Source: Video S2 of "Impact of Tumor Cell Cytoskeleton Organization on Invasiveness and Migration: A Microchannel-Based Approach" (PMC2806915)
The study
The authors build a PDMS-on-glass migration chip in which narrow channels connect two taller medium reservoirs. They coat the inside with fibronectin, seed human pancreatic cancer cells (Panc-1) close to the channels, and film how the cells behave at and inside them, with or without the bioactive lipid sphingosylphosphorylcholine (SPC, 10 µM).

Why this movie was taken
It gives representative examples of how cells that contact a channel can behave. Three separate recordings are shown side by side, each with one vertical channel 7 µm wide, 11 µm high and 150 µm long. The opening frame carries a text overlay. Imaging is phase contrast, with no fluorescent marker; the bright lines include the channel walls. The cell in the right panel was SPC-treated; the treatment in the other two is not clearly stated. The methods give one image every 4 min; the sequences cover 6 h 34 min, played at 3000× real time, with a printed clock (h:min). Scale bar 50 µm.

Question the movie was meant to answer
What do Panc-1 cells do when they meet a narrow channel, and how do the three examples differ in position and shape over time?

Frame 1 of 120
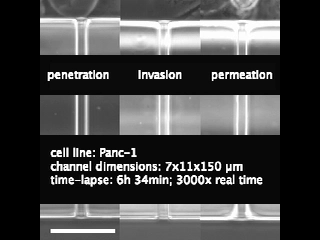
Panc-1 cells, from a human pancreatic ductal carcinoma, sit in the upper reservoir at the mouths of channels only 7 µm wide, narrower than a spread cell and probably narrower than its relaxed nucleus. On fibronectin, such cells normally grip through integrins, push out actin-driven protrusions and pull the body forward by actomyosin contraction. To enter a channel, the cell must also deform its keratin network and nucleus, usually its bulkiest, stiffest part. In other work, SPC gathers keratin around the nucleus of Panc-1 cells and makes them more deformable, which could ease passage; only the right-hand cell is known to have received it.

The experiment asks how far each cell commits to the confined space. The panel titles, penetration, invasion and permeation, name outcomes that the cells have yet to show.

At the start, the left cell lies against its entrance with a broad, curved margin, while the right cell is compact and phase-bright just above its opening, suggesting a rounded, thick body. Cell margins in the middle reservoir are harder to assign. No cell body is evident in the visible channel stretches or far reservoirs, but the text hides much of each channel, and glare at the middle and right entrances could mask a thin protrusion.

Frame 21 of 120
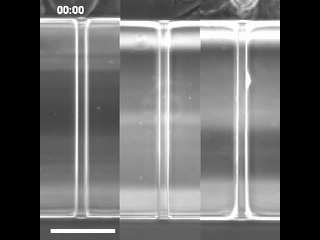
The cells have not yet acted. The clock still reads 00:00, and the left cell's curved margin and the compact right cell are the same as in the title frame, so no migration time has passed.

With the text gone, all three channels can be followed along their full 150 µm. None shows a recognisable cell body, and no cell is evident in the visible part of the far reservoirs. The Panc-1 cells therefore start outside the confined space, and any cell body later seen in a channel will have had to enter during filming. A thin, flat lamella at an entrance could still be lost in the wall glare, so first probing contacts cannot be excluded.

The bright bulge partway along the right channel lies on the outer side of its wall and leaves the lumen unobstructed. It is probably a flaw in the PDMS rather than a cell, and should not be mistaken for the SPC-treated cell's progress.

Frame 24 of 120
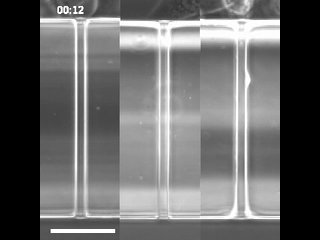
The SPC-treated cell in the right reservoir is remodelling before any clear entry. Over 12 minutes its phase-bright, rounded body has broadened and settled a few micrometres closer to the wall, with its outline changing at each time point. This is probably cortical actomyosin and shifting adhesions repositioning a thick body that is still only loosely spread. A thin, straight process, present beside it from the start, can now be followed inside its outline, so it is probably the edge or protrusion of a neighbour lying under or across it, although a fibre of its own is possible.

A faint spot just inside the right channel might be the tip of a first lamella, but it is too weak against the wall glare to count as entry. The margins in the middle reservoir also shift, showing that those cells are active, while the left cell keeps its broad curved edge with little net advance.

All three channels still lack a cell body, so none of the cells has yet brought its nucleus into confinement.

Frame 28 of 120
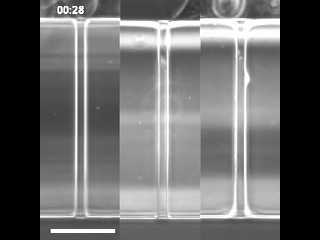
Cells in the middle and right examples are now extending leading edges into their channels, the first clear entry of the film. In the middle channel an uneven front emerges from the entrance glare and reaches about 30 µm in, moving roughly 1 µm per minute over the last 8 minutes. The faint spot in the right channel also advances to nearly 30 µm, developing small paired bright ruffles, so it was probably the tip of a lamella after all.

This steady, one-way progress fits actin polymerisation pushing the membrane forward while integrins grip the fibronectin-coated walls. No bulky body follows, so the nuclei are probably still outside.

The rounded right-hand cell has become smoother and stays beside the opening, perhaps poorly attached or preparing to divide. The ruffled front may therefore belong to a flatter neighbour, and its link to that round cell is unproven. The left cell holds its position, with nothing visible in its channel.

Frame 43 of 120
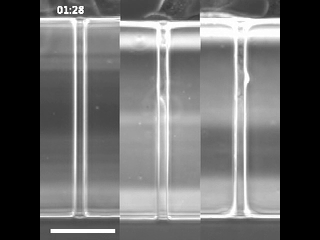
All three recordings now have a protrusion in the channel, and the middle cell is the first to bring in what is probably its nucleus. Its front surges, thins and draws back around 48 to 56 min, reaches about 70 µm by 01:12-01:20, then slips to a sharp, curved edge near 60 µm. Such cycles fit actin-driven protrusion whose grip on fibronectin sometimes fails. Outside, an oval with a dark central spot, the usual phase-contrast look of a nucleus and nucleolus, moves down to the mouth by 01:16 and is gone from the reservoir by 01:20, while dark texture appears in the first 10-15 µm of lumen. A domed margin, probably the cell's rear, still covers the mouth.

The right front advances more steadily, to nearly 60 µm at about 0.5 µm per minute. The round SPC-treated cell flattens against the wall beside this entrance by 40 min, with no daughters visible, which makes the earlier suggestion of division less likely. Whether it or a neighbour owns the protrusion is unclear.

In the left channel a faint, thin tip leaves the entrance glare at about 01:16 and reaches roughly 20 µm by 01:28, most simply a weakly contrasting lamella, with no body behind it.

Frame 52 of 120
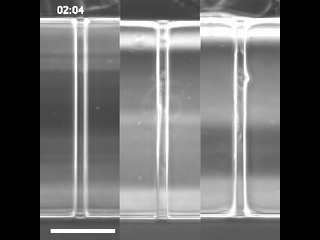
The middle and right cells now bring their bodies into confinement, not just their protrusions. In the middle example the front surges from about 60 to 100 µm by 01:52, pauses, then sends a thin tip to roughly 115-120 µm. The domed rear margin outside shrinks and disappears by 01:40, and a compact landmark in the cytoplasm, probably the nucleolus region followed from the mouth, travels from about 20 µm at 01:36 to 41 µm at 02:04. The front has probably gained firm grip on the fibronectin-coated walls, while actomyosin contraction draws in the nucleus and then the rear.

The right cell advances more evenly, to about 90 µm, with banded texture moving in behind the front. From about 01:52 a ragged, notched edge appears behind it and lies 20-25 µm inside by 02:04, suggesting a retracting rear, although glare could hide a tether. The flattened cell still lies outside that entrance, so the entrant is probably a neighbour of it.

The left tip keeps creeping, from about 20 to 38 µm at roughly 0.5 µm per minute, still thin and without a recognisable body.

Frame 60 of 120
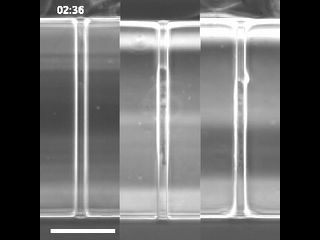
The middle and right cells are now fully confined and migrate as self-contained columns. Each has a distinct, blunt rear with clear lumen behind it, confirming that both bodies entered. Their nuclei must therefore be inside too; none is outlined, but compact internal landmarks, probably the nuclear regions, move with each body, from about 41 to 63 µm in the middle cell and from about 50 to 68 µm in the right one.

The right, SPC-treated cell moves almost as a unit: its rear goes from about 24 to 46 µm and its front from about 92 to 115 µm, so its length stays near 70 µm. Adhesion turnover and rear contraction probably keep pace with protrusion. It passes the wall bulge without stalling.

The middle cell is less coordinated. Its rear advances from about 17 to 36 µm after 02:08, while a thin tip probes to roughly 130 µm and the clearly visible front returns to near 110 µm, probably because its newest attachments are weak.

The left tip creeps from about 38 to 49 µm, pausing near 44 µm between 02:12 and 02:24. Its slow, one-way travel fits a thin lamella, but no bulky body follows.

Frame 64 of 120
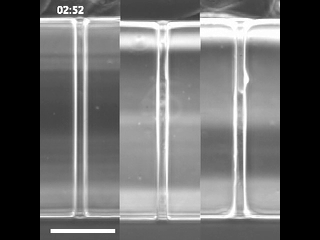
The middle cell now protrudes at both ends, while the SPC-treated right cell keeps a clear front and rear. Until 02:44 the middle cell's blunt rear gains only about 2 µm. That edge is then replaced by a tapering extension along the wall, which reaches back to about 15 µm from the entrance by 02:52. Its front meanwhile stretches to roughly 140 µm, close to the exit. The rear has probably lost contractile dominance and resumed actin-driven protrusion, so two leading edges pull against a nearly stationary granular middle. A second cell entering behind could look similar, but nothing was seen advancing from the mouth beforehand. My reading of a settled rear was therefore premature.

The right cell's rear moves from about 46 to 55 µm, and its ragged edge becomes a smooth, slanted crescent, probably as trailing adhesions release unevenly. Its faint front reaches about 125–130 µm.

The left channel's mark creeps to about 55 µm, still without a recognisable body.

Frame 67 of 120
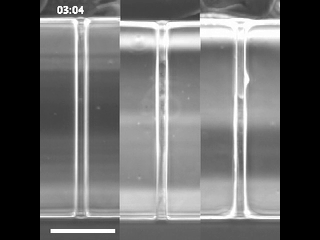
The middle cell is shifting its bulk back toward the entrance, which fits its new rear-side protrusion becoming dominant. Its internal landmark, probably the nuclear region, moves back about 5 µm, from 64 to 59 µm, at a nearly even pace, and the granular zone now begins about 30 rather than 44 µm inside. A faint exit-side strand still reaches to within a few micrometres of the exit at 02:56-03:00, but beyond roughly 100 µm the former front narrows into wall-hugging material. Actomyosin contraction is probably drawing cytoplasm toward the better-anchored end, turning the old front into a tail. This supports early repolarisation, although a temporary rebalancing between two fronts is still possible.

The SPC-treated right cell keeps its original polarity. Its crescent-shaped rear advances about 4 µm, to roughly 59 µm, with clear lumen behind; its faint front cannot be measured reliably.

The mark in the left channel has moved to about 61 µm at roughly 0.5 µm per minute. Such persistent inward travel strengthens the case for a thin lamella tip, although no bulky body follows.

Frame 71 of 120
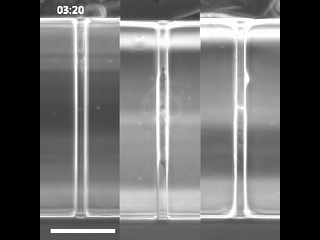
The middle cell's repolarisation has not held. Its exit-side strand is gone, and its old front pulls in to a short edge about 95-105 µm inside by 03:12-03:16. Its internal landmark stops at 03:08, then reverses and moves about 12 µm toward the exit by 03:20, at roughly 1 µm per minute. The entrance-side taper then withdraws by 03:20, clearing the lumen to about 35 µm while a dark new tip extends exitward to about 115 µm. I read the earlier backward shift too strongly; temporary rebalancing fits better. Both ends probably lost grip on the fibronectin, letting actomyosin shorten the cell before the original direction regained the lead.

The SPC-treated cell stays polarised. Its rear advances from about 59 to 68 µm, faster after 03:12, and squares off across the lumen, probably as trailing adhesions release together.

The left cell now sends a textured protrusion from about 10 to 35 µm inside. The fainter mark, near 69 µm, remains ahead of it, so its identity as a lamella tip is still unproven.

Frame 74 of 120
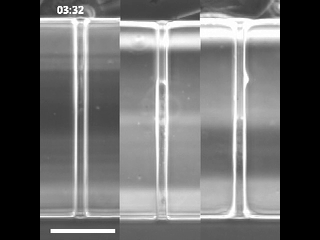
The middle cell has restored a clear front and rear, with both ends again moving toward the exit. Its rear snaps from about 35 to 42 µm by 03:24, then creeps to 45 µm as a blunt edge, while its dark tip extends from about 117 to nearly 140 µm. Granular landmarks also move roughly 8 µm exitward, so the cell body travels as well. Released trailing adhesions and rear actomyosin contraction probably pull it behind the new protrusion, further weakening my earlier repolarisation reading.

The SPC-treated cell's rear moves steadily from about 67 to 75 µm. Internal texture shifts with it, supporting whole-body translocation, though its front is still unresolved.

In the left channel, textured material extends toward the faint mark, now stalled near 67–69 µm. They may be one thin protrusion, but no bulky body follows. Outside, a curved cell margin slides about 7 µm toward the mouth; its link to the protrusion is unproven.

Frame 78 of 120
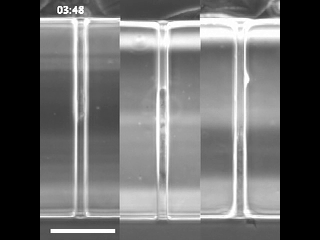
The SPC-treated cell has probably begun to leave confinement. Its blunt rear narrows into a thin, uneven tail while advancing from about 75 to 89 µm, and a small dark, spiky projection appears in the far reservoir at 03:44-03:48, a few micrometres past the exit. Its position fits a body still about 70 µm long, with actin now pushing a lamella onto open fibronectin. Most of the body remains inside, and internal texture that may mark the nuclear region is still near 117 µm.

The middle cell again loses its leading tip: the front retracts from nearly 140 to about 118 µm by 03:40, then recovers to about 125 µm. Its rear still advances from about 45 to 52 µm, so the cell shortens, probably because rear contraction continues while its newest front adhesions fail.

In the left channel, the mark moves from about 68 to 76 µm and becomes a slanted tip across the lumen, with granular material behind it. It is therefore very likely a true leading edge, though body entry is still unproven.

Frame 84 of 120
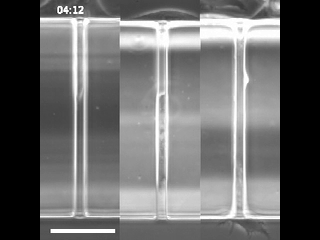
The SPC-treated cell is now transferring itself out of the channel. Its thin tail lets go abruptly, so the rear jumps about 9 µm, from 89 to 98 µm, in the 4 minutes to 03:52, against about 3 µm per 4 minutes before, then advances to about 115 µm. The internal texture ahead of the rear also speeds up, to more than 1 µm per minute, so the whole body accelerates. Meanwhile the spiky projection past the exit becomes a ruffled fan about 40 µm wide. Freed from lateral confinement, actin can spread the lamella sideways over fibronectin, and its new grip probably helps contraction draw the body out. In other tumour cells the deformed nucleus springs forward as it clears a constriction (PMC6627020); the nucleus here may be nearing the exit, but it is not yet outlined.

The middle cell's rear creeps from about 52 to 57 µm, and its wavering tip stays near 125 µm. A domed margin returns over its entrance, with faint texture just inside. Similar texture behind the right cell suggests that neighbours are probing both vacated lumens.

The left leading edge wavers, then withdraws from about 76 to 61 µm, mostly after 04:08. Its adhesions probably failed; no body has entered.

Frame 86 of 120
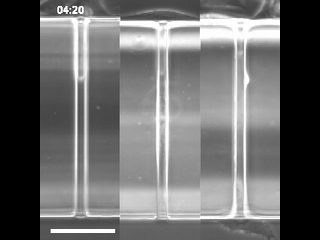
The middle cell has abruptly reversed its internal balance again. Its blunt rear near 57 µm disappears by 04:16, replaced by a granular extension that reaches to about 40 µm from the entrance. At the other end the dark front thins rather than withdrawing and stretches a faint strand to about 140 µm, so the cell briefly lengthens in both directions. Its internal landmark shifts back about 7 µm, so the body itself is moving toward the entrance. The old rear has probably resumed actin-driven protrusion and now pulls harder than the stretched front. A neighbour touching it from behind could contribute, but would not by itself explain the landmark shift. After the earlier temporary reversal, lasting repolarisation cannot yet be claimed.

The SPC-treated cell continues outward: its trailing texture moves from about 115 to 125 µm, while dark, rounded spots resembling nucleoli appear at the exit within the spread cell by 04:20, the first sign that the nucleus is emerging ahead of the tail. A mark persists about 25 µm inside behind it, probably a neighbour's tip.

The left leading edge keeps withdrawing, from about 60 to 45 µm, and changes from slanted to blunt, consistent with a retracting protrusion.

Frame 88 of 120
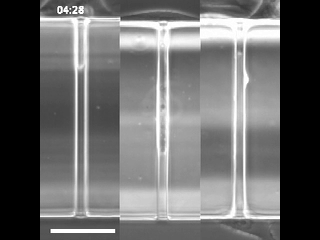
The middle cell is now turning back, with its former front converted into a rear. The exit-side end withdraws to about 115 µm by 04:24, then to a sharp, blunt edge near 101 µm at 04:28, leaving clear lumen beyond. Meanwhile the opposite tip runs from about 40 to 32 µm and then apparently to within 17 µm of the entrance, and the internal landmark moves about 12 µm the same way in 8 minutes, the fastest body movement so far. Contraction is probably now concentrated at the exit-side end while actin drives the entrance-side tip, making repolarisation more convincing than in the earlier, brief reversal.

The SPC-treated cell is almost out: its trailing texture moves from about 125 to 140 µm, and its lamella edge smooths beyond the exit. An oval outline with a dark spot inside it now lies beside the opening on the open floor. This is the usual phase-contrast look of a nucleus with its nucleolus, so the nucleus has very probably passed the exit while the tail is still inside.

The left protrusion keeps retracting steadily, from about 45 to 36 µm, with no body following it.

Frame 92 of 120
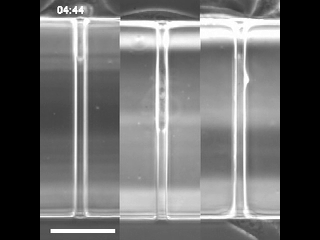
The middle cell is committing to its turn back, and its whole body now travels toward the entrance. The exit-side end, now the rear, draws in almost evenly from about 101 to 83 µm and stays a blunt, curved cap with clear lumen behind. The internal landmark moves about 13 µm the same way, at a steady 0.8 µm per minute, so this is translocation rather than retraction of one end. Myosin-driven contraction and adhesion release at the new rear probably push the cytoplasm forward. The new front is lost in the entrance glare, so exit from the channel cannot be claimed.

The SPC-treated cell has almost completed permeation. Its nucleus, an oval with a dark nucleolus, slides away from the opening over the far floor with the lamella, while a last bit of trailing material stays about 5 µm inside the exit from 04:28 to 04:44, probably still held by its final adhesions.

The left protrusion withdraws further, from about 36 to 31 µm, making abandoned probing more likely than body entry.

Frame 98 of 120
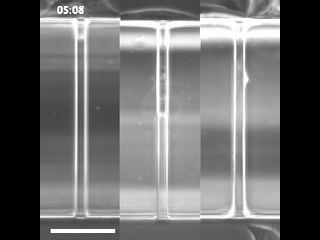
The SPC-treated cell has now cleared the exit and walks away across the far floor. The last trailing material leaves the channel by 04:48, and the nucleus, with its dark nucleolus, is carried off inside the cell. The nearest margin slides about 15-20 µm sideways, exposing bare floor below the opening, and the edge becomes brighter and curved, probably a thickened trailing side whose adhesions are releasing. A faint mark behind it creeps from about 27 to 36 µm, mostly after 05:00, consistent with a neighbour probing the vacated channel.

The middle cell keeps its reversed polarity. Its blunt rear advances from about 83 to 73 µm by 05:00, then gains only 1-2 µm more. Its internal landmark nevertheless keeps moving toward the entrance, about 14 µm in all, so the body is still travelling while the rear lags, perhaps held by remaining adhesions. The leading end stays lost in glare.

The left protrusion retracts from about 31 to 14 µm, fastest around 05:04, as if its last firm grip failed. Its blunt, unfollowed tip further favours probing without body entry.

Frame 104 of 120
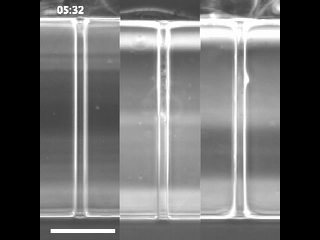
The middle cell falters again, and its return stops. Its internal landmark first travels on toward the entrance, from about 44 to 37 µm by 05:20, halts, then begins to shift back toward the exit, to 40 µm by 05:32. Its rear draws in from about 71 to 64 µm by 05:20, holds, then pushes back exitward to about 72 µm within the last 4 minutes, ending in an uneven, bright lip. The end therefore re-extends strongly while the body follows only slightly. A bleb driven by contractile pressure or a new actin-rich protrusion could do this. My reading of a commitment to return was therefore too strong, and the cell remains confined.

The left protrusion finishes withdrawing, from about 14 µm to the entrance glare by 05:20, without a body having entered. Faint texture remains in the first 5-10 µm, so contact persists.

The SPC-treated cell crawls out of view by 05:20, its margin receding at roughly 1 µm per minute or slightly more, consistent with productive migration on open fibronectin after permeation. Behind it, the neighbour's mark weakens but can still be followed inward, to about 43 µm by 05:32.

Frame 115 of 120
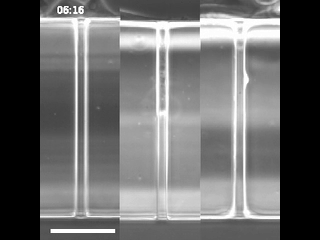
The middle cell stays trapped in indecision, working its exit-side end without carrying its body out. That end re-extends unevenly from about 72 to 83 µm inside by 05:52, drops back to near 71 µm by 05:56, wavers again, then retracts to a sharp, bright, blunt cap near 71 µm by 06:12-06:16. Its internal landmark moves only about 4 µm exitward by 05:40 and then back to 40 µm, so this is probably repeated actin-driven probing with weak adhesion, pulled in each time by actomyosin. The domed margin outside the entrance also recedes, and no body emerges there, supporting continued confinement within the channel.

In the right channel, the neighbour's probe becomes clear: a thin, textured process follows one wall, reaches about 45 µm by 05:40, then draws back to roughly 36 µm by 06:04-06:08 and to a curved edge about 20 µm inside by 06:16. It therefore advanced, then retreated, with no body following.

The left cell, or one beside it, probes again. Texture moves inward from the mouth after about 05:40, and a faint tip advances from about 15-20 µm to 27 µm by 06:16. No body follows, so this repeats the earlier exploratory behaviour on a smaller scale.

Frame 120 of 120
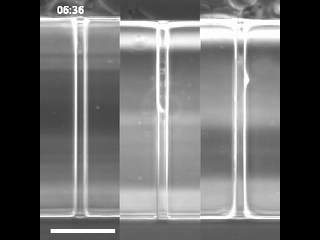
The middle cell ends the film still confined, its exit-side end cycling without real travel. The blunt cap loses definition at 06:20-06:24, re-forms by 06:28 about 3 µm closer to the entrance, then slants and bulges back to near 70 µm. Its internal landmark dips about 4 µm toward the entrance and partly returns, so actin protrusion and actomyosin contraction are probably near balance, with no stable front-rear polarity.

In the right channel, the neighbour probes again, its textured tip advancing from about 20 to 31 µm, mostly after 06:24. Cells crowd at that mouth, a rounded one among them, but none brings a recognisable body inside.

On the left, the renewed probe stops advancing at about 27 µm and slips back to 24 µm by 06:36, still a thin tip with faint texture behind it.

The examples thus show protrusion without body entry, entry without exit, and full passage with sustained polarity. One SPC-treated cell, with the others' treatment unclear, cannot show that SPC made the difference.

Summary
Panc-1 cells move through these channels by coupling front protrusion, fibronectin grip, deformation of the body and nucleus, and rear release. That machinery is inferred; phase contrast shows only its results.

All three channels began without a recognisable body. By 00:28 the middle and right examples had sent in leading edges, the left followed with a faint tip at about 01:16, and by 02:36 the middle and right bodies were fully confined. The right, SPC-treated cell kept one polarity: it stayed about 70 µm long, pushed a lamella past the exit at 03:44, brought out what is very probably its nucleus at about 04:20-04:28, freed its last trailing material by 04:48 and crawled out of view by 05:20. The middle cell's probable nucleus entered at about 01:20 and its front came close to the exit, but the cell shifted back by 5-6 µm around 02:48-03:08, recovered, then turned back from 04:16 and carried its interior more than 50 µm toward the entrance by 05:20. After that its body only wavered by several micrometres, and it ended still confined. The left example's thin protrusion crept at about 0.5 µm per minute to about 76 µm by 03:48, withdrew to the mouth by 05:20 and probed again to about 27 µm by 06:16, without bringing a body in.

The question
Panc-1 cells can probe, enter and stay, or pass through. On the left ("penetration"), a protrusion enters and retracts while the body stays outside (frames 40–104; retracting tip in 88). In the middle ("invasion"), the whole body enters, lengthens, shortens and reverses, but never exits (frames 60–120). On the right ("permeation"), a column with a steady front and rear crosses, then spreads on open floor (frames 52–98).

The movie answers clearly how position and shape differ, but only partly what each cell does internally. Nuclei with dark nucleoli can be recognised on the open floor, before the middle cell enters and after the right cell exits; inside the channels they can only be inferred from moving internal texture, and glare hides the entrances. One example per outcome gives no frequencies and cannot show an SPC effect.

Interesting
1. The middle cell repeatedly switched its dominant end, and its internal landmark, probably the nuclear region, moved too, so the body was involved. During the main reversal both ends first stretched outward, to about 40 and 140 µm, before the exit-side end let go. Front and rear programmes may compete under confinement. I am confident of the reversals but not the cause. Rac/RhoA biosensors and myosin imaging, with mild myosin inhibition, would test this.

2. The SPC-treated cell's rear jumped about 9 µm in the 4 minutes to 03:52, just after its lamella appeared outside, and its interior sped up from about 0.7 to 1.2 µm per minute. New anchorage may have helped pull the tail free, or the tail may have released independently. Nuclear recoil, known to speed other tumour cells leaving constrictions (PMC6627020), could add to the later exit. This is one event, so confidence is low. Removing fibronectin beyond the exit while imaging paxillin and a nuclear marker would separate these.

3. Deep probing did not ensure body entry: the left protrusion reached 76 µm and a neighbour's, in the vacated right channel, about 45 µm, and both retracted. In the middle cell, by contrast, the probable nucleus followed into the mouth while the front was about 70 µm in. Entry may depend more on lasting grip or nuclear deformation than on reach. Confidence is moderate for the behaviour and low for the mechanism. Nuclear and keratin markers, varied channel width and lamin A/C depletion could test it.

